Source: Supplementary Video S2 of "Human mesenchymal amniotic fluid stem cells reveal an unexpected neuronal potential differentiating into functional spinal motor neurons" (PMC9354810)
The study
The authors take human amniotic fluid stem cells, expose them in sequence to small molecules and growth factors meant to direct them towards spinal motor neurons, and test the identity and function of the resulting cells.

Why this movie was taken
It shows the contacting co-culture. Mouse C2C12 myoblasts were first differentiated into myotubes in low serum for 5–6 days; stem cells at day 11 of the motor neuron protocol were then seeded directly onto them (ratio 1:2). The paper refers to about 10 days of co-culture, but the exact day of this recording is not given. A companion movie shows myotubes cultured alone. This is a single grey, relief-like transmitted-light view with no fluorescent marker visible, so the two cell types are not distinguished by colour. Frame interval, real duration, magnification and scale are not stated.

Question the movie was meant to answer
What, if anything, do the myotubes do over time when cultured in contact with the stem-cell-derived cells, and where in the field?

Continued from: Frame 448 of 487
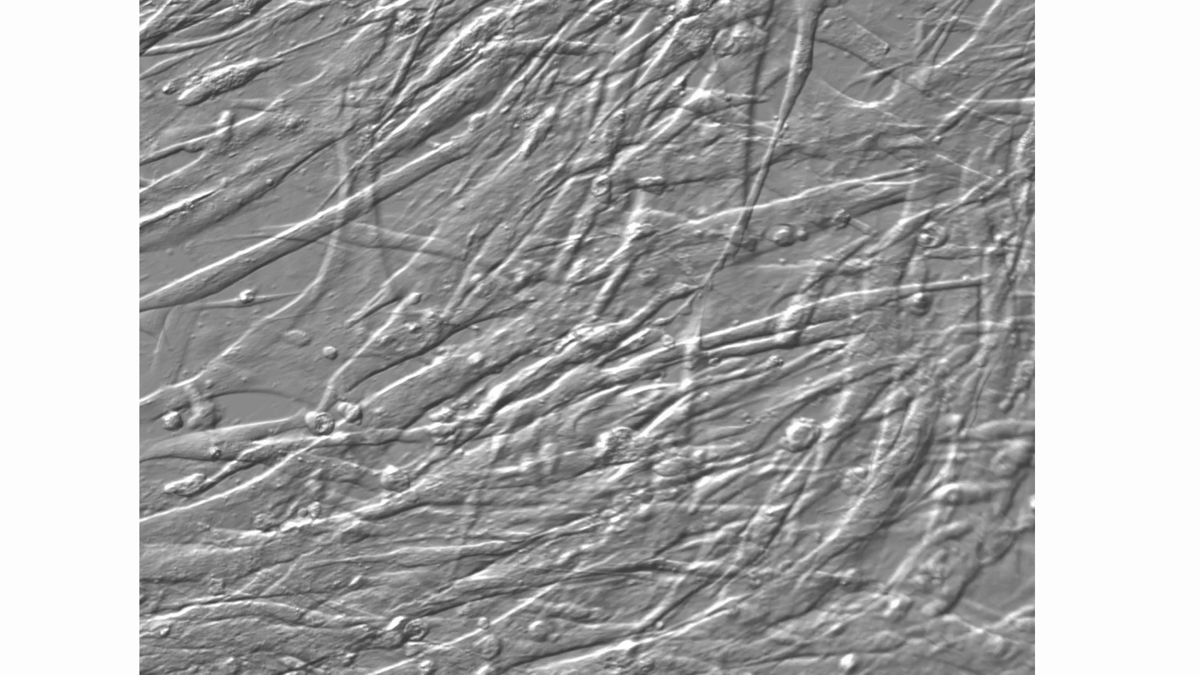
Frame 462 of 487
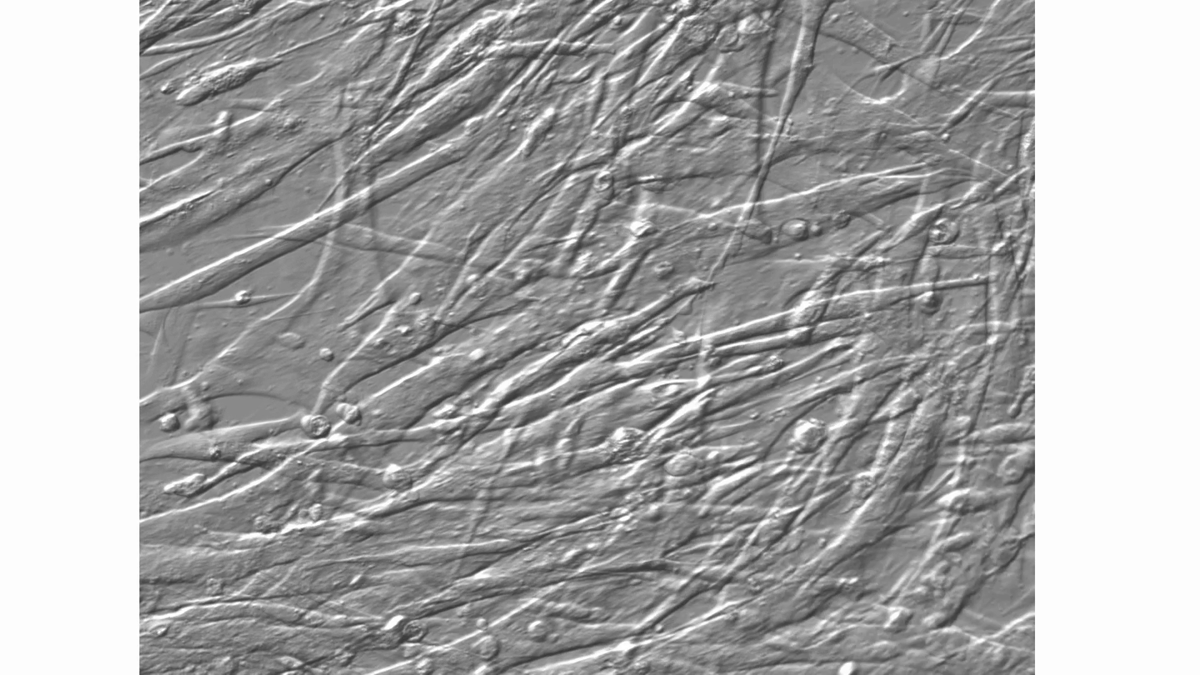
The central myotubes have finished an eighth contraction and largely relaxed. Shortening was almost complete at frame 448: the bowed fibres and the lower-right corner sharpen by 450, and the bundle holds its pulled-in shape through 455. At 457–460 it blurs again, with its rounded cells and the centre about halfway back outward. By 462 the fibres are sharp, rounded cells at the upper right have moved up and outward, the lower edge has dropped, and far-left cells are back near rest, so tissue again spreads from the middle.

Probably calcium returns to its stores, myosin detaches, and the stretched neighbours recoil. The active phase again lasts about 30 frames. Because the frame interval is unknown, a hold of a few frames could belong to one ordinary twitch.

At the same spacing, the next cycle would begin a few frames after the movie ends. A self-firing myotube and neuronal input remain unseparated.

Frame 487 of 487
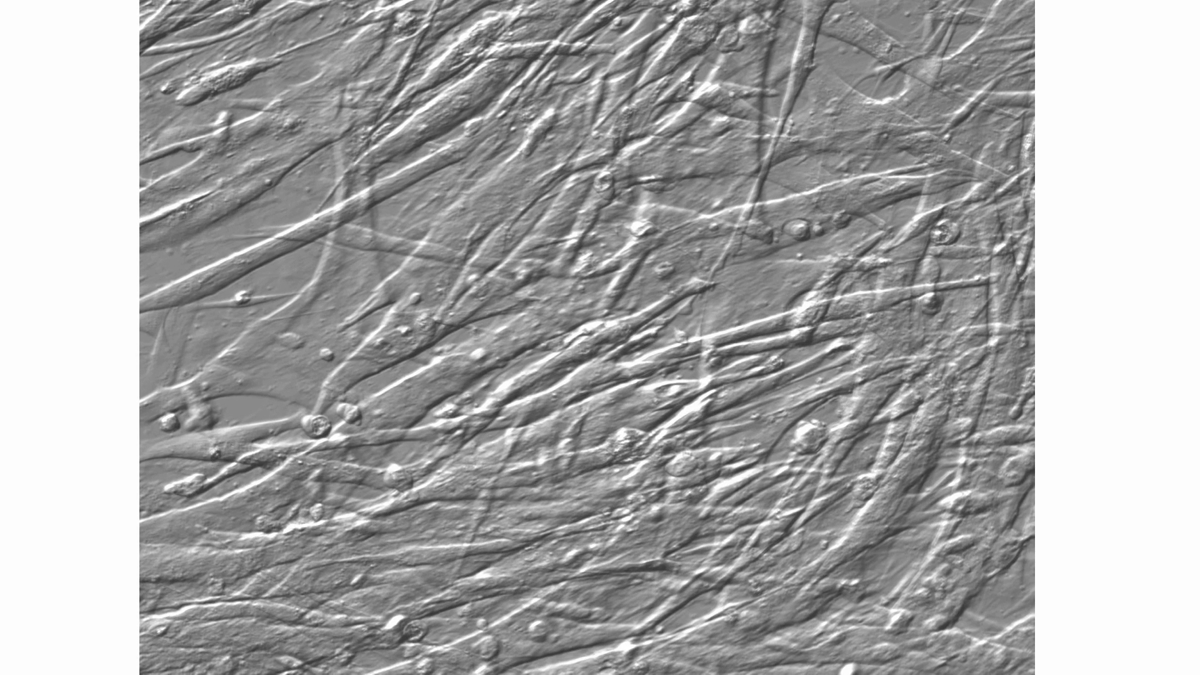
The myotubes end the movie at rest, with only the last trace of recoil from the eighth contraction. A few rounded cells on the central and right-hand bundles lie very slightly further outward than at frame 462. The lower-right fibres stay sharp along their resting curve, the far-left cells hold still, and no new height change begins, as the 60-frame spacing predicted. The last calcium is probably being pumped back into its stores while neighbours take up the remaining slack.

Over the whole movie, one coupled sheet shortened and relaxed eight times. Its fibres shortened most in the lower bundle left of centre, about 4–5%, while much of the right-hand tissue was towed and the far left was at most tugged along. In the companion movie of myotubes alone, a single long myotube also twitches rhythmically, moving its free end slightly while nearly all its neighbours stay still. Rhythm alone is therefore not a sign of nerve; the difference is how much tissue moves together and how far. That does not show innervation, which would need replicate fields, markers for synapses, and loss of the contractions when acetylcholine receptors are blocked.

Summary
C2C12 myotubes are fused, multinucleate muscle cells. When excited, they normally release calcium from the sarcoplasmic reticulum, actin and myosin shorten the fibre, and calcium re-uptake lets it relax. Calcium and voltage were not imaged here.

One coupled sheet in the centre and right contracted and relaxed eight times. The inward pulls appear at frames 26, 86, 147, 208, 268, 329, 383 and 444. Movement lasts about 30 frames per cycle, followed by about 30 frames of near rest. Intervals are about 60 frames, except that the seventh contraction came about 5 frames early.

Each cycle begins with the right side softening, most at the lower right, and shifting slightly outward, probably as the sheet lifts or tilts. The tissue is then drawn inward, by up to about 2% of the field width, the lower right changes height again, and everything recoils. Cells on the far left shift only slightly toward the centre, probably as passengers. By frame 487 the sheet was back almost exactly where it began, so its attachments withstood every pull. Real durations are unknown.

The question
In contact with the stem-cell-derived cells, the myotubes contract repeatedly and together. Displacement is greatest in the centre and right, but the fibres shorten most along their length in the lower bundle left of centre, by about 4–5%. The curved lower-right fibres shorten by about 2%, and tissue between the two is stretched, so part of the right-hand movement is towing. The movie answers what happens and where: compare rest at frames 1 and 487, the height change at 262, and the shortened state at 153 and 389. The kymograph shows all eight cycles. Which individual fibres make the force is less certain, because attached neighbours move too.

In the companion movie of myotubes alone, one long myotube twitches rhythmically, about every 55 displayed frames, and moves its end several times less far; nearly all other tissue there stays still. Other work also reports spontaneous contraction in a few unstimulated C2C12 myotubes (PMC3534077). The co-culture therefore differs in how much tissue moves and how far, not in having a rhythm.

It does not show why they contract. Spontaneous myotube firing, secreted factors, better muscle maturation and synaptic input all remain possible. These are single fields, the cell types are not distinguished and no blocker is applied, so innervation is not demonstrated.

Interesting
1. The contractions are nearly periodic, agreeing to about one frame in six of seven intervals, with one early beat. A pacemaker-like myotube or a rhythmic neuron could drive this, and the lone twitching myotube in the companion movie shows that muscle can keep a rhythm without added cells. Cycles are caught at slightly different stages, so this is not a looped clip; a single lost image could still explain the early beat. Calcium imaging of both cell types, before and after acetylcholine receptor block, would test the origin.

2. The right-hand tissue moves slightly outward and changes height before it is pulled in. Muscle beyond the view may tense first, or the sheet may tilt as the central fibres begin to shorten. The outward shift and graded defocus are clear, but their cause is uncertain. Fast volumetric imaging over a wider field with labelled membranes would separate these.

3. Each pull reaches almost the same shape, and a small recoil lingers after the main release. Similar peaks suggest that the same fibres are recruited each time with little fatigue. The slow tail could be residual calcium or viscoelastic neighbours. I am confident of both observations, less so of the cause. Traction force microscopy with simultaneous calcium imaging would show whether tension outlasts calcium.

